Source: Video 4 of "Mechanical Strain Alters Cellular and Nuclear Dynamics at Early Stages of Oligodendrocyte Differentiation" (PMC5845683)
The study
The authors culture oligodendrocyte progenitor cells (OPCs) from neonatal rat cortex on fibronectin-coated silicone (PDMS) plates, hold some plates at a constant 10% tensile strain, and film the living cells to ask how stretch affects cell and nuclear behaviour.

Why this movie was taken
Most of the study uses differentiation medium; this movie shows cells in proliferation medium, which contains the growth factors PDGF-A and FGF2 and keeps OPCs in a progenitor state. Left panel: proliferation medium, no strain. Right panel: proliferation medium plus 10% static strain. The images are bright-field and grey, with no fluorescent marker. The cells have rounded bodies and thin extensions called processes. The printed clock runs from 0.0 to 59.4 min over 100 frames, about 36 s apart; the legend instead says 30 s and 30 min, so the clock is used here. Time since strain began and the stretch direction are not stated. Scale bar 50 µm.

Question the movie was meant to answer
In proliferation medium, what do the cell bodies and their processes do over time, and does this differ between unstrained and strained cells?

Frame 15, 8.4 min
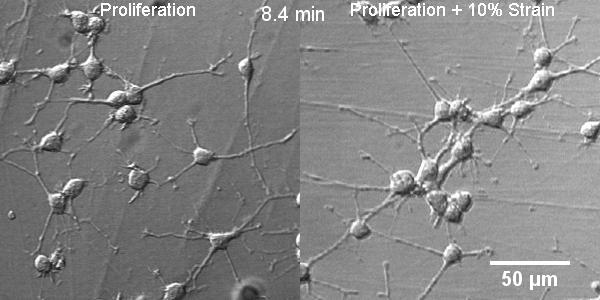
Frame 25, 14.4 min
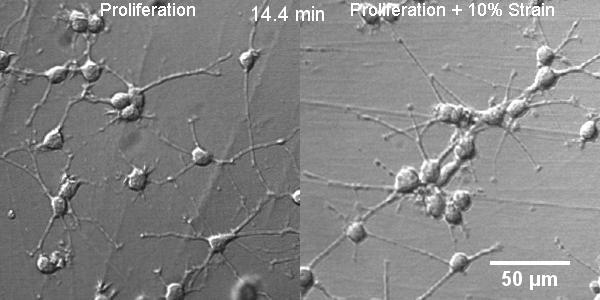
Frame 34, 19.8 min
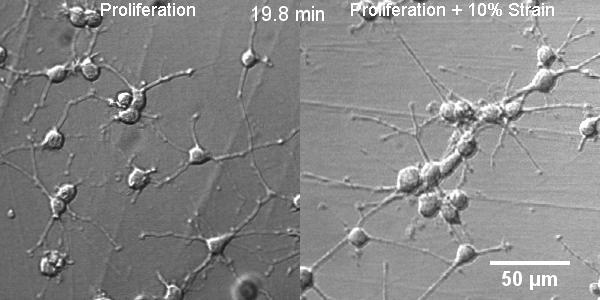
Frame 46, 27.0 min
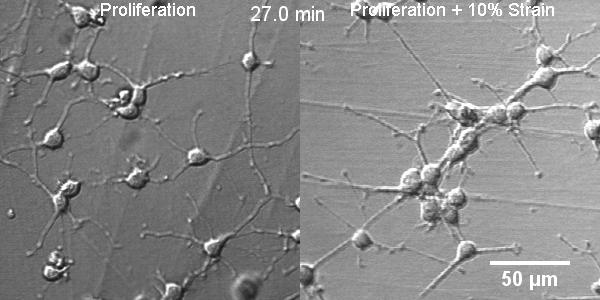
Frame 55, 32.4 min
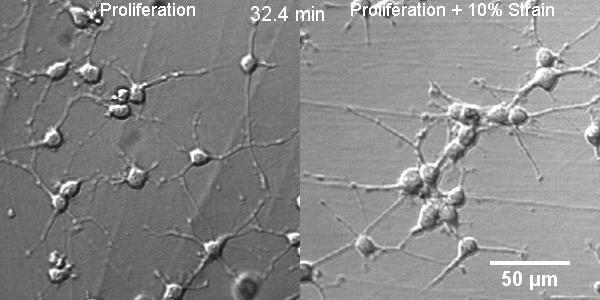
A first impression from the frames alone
New processes grow where old ones had been withdrawn. A strained process regrows about 10 µm onto a knob it had left (by frame 20). The oval cell extends along a line where a faint thread lay (by frame 55). The unstrained trio's process becomes beaded and reaches the next cell (by frame 70), apparently along its earlier thread. Retraction fibres or deposited matrix could act as a short-term path memory. It occurs in both panels, so it would not depend on strain.

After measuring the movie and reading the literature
Glial processes often refill threads left behind
In two of three cases where young brain glial cells seemed to regrow a process along its old path, a thin thread stayed visible there in most or all frames checked, so the cells probably refilled a leftover thread; the third case is less certain.

Three processes return to ground they had left, and the first reader suggested path memory. First, what cannot be tested: whether the threads are membrane, and whether matrix was deposited. There is also no second movie in this medium.

In two of the three cases the path was not visibly empty. The strained oval cell first extends over ground with no detectable thread just before, joins a thread between two other cells, and withdraws its thick part. A thread remains in 14 of 14 frames (40-53) by a test in which blank paths had the same freedom to find a line, and the thick part then re-advances along it. The unstrained trio's front retreats about 28 µm and returns about 12 µm along a thread detected in 14 of 16 frames. By frame 70 the last 20 µm is still thread, so the thick process has not newly reached its neighbour.

The third case is mixed. The strained chain cell's shaft seems to part from a knob and reach it again by frame 20. A thread was above null in 9 of 12 frames, but not at frames 17-18, just before the rejoining; a looser test had passed both. Over these frames a process from the left that held the shaft in a V lets go and the shaft straightens. Release and straightening is my preferred reading, at about 60%; fast regrowth is not excluded.

Across each panel, vacated ground is reoccupied more often than never-occupied ground at the same distance: 4.6 unstrained, 1.7 strained. Matching leftover texture lowers this to 2.3 [1.5-3.2] and 1.2 [0.75-1.9]; near background the intervals include 1. The unstrained remainder counts against a pure leftover-thread account, though swaying processes could produce it. With one field per condition, nothing can be said about strain.

No clear repeat was found in 3 other movies. In Video 3 one strained cell withdraws a branch and sends others elsewhere; Video 2 does not resolve threads.

The paper reports more frequent extension and retraction under strain and plots time-stack widths; its five figures and Figs S5-S6 do not show path reuse. Regrowth along retraction fibres is already stated for neurites, and footprint memory was shown in epithelial cells. What is left is two OPC examples of a known behaviour, with mechanism untested.

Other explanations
(a) Memory in deposited matrix or adhesion with no membrane left. For: unstrained residual-matched ratio 2.28 [1.53-3.16]; event 1 thread undetected at f17-18. Against: strained 1.22 [0.75-1.93]; background-only intervals include 1; threads detected throughout event 2 and nearly all of event 3; coarse texture bins and sway can leave a remainder. About 8%.
(b) Fast true regrowth in event 1. For: thread below null at f17-18. Against: 11 µm in 1-2 frames would be about 9-18 µm/min, and the V opens at that moment. About 30% for that event.
(c) Chance direction. Against: raw reoccupation exceeds distance-matched ground in both panels. About 5%.
(d) Substrate scratches as guides. The strained ones are near-horizontal and none of the paths follows one. Under 3%.
(e) Focus or lighting changes hide the thread. Brightness does drift. Plausible for single faint frames, not for fronts moving tens of pixels.
(f) In event 2 the cell body is pulled along its own anchored thread. Compatible with the main explanation, not separable; about 40% as the driver.

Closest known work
Nearest: PMC3705140 (opened), NG108-15 growth cones. It states that after collapse a neurite may 're-grow along neurite remnants (retraction fibers)' and shows fibres drawn out while tips stay attached. Same: thick front retreats, thread stays, regrowth along it. Left as new: only that it is seen in rat OPCs, in 2 events.
PMC8257581 (opened): MDCK cells leave fibronectin/laminin footprints that bring them back, tested on conditioned substrates. Differs: whole-cell migration, long times, no thread.
PMC5478281 (opened): axon shafts adhere, unzip and straighten under tension; lateral protrusions can pull on shafts. Nearest to event 1; neurons, not OPCs.
PMC3676349 (opened): oligodendrocyte processes retract and re-extend after cutting or NMDA; passages read do not address the path.
PMC7614879 (abstract only): mitotic retraction fibres as a memory of interphase shape.
Three OPC-related searches found no OPC report.

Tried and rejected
Drift as the cause: too small. My earlier claim that the thread is continuous in all 3 events: narrowed to 2 of 3 after the stricter null. A check nulls: not endpoint-optimised, and the distant one included cells. New arrival of the thick process at its neighbour by f70: the thick part stops short. Raw panel-wide enrichment as memory: falls after residual matching. Strained vs unstrained comparison: one field each, not attempted.

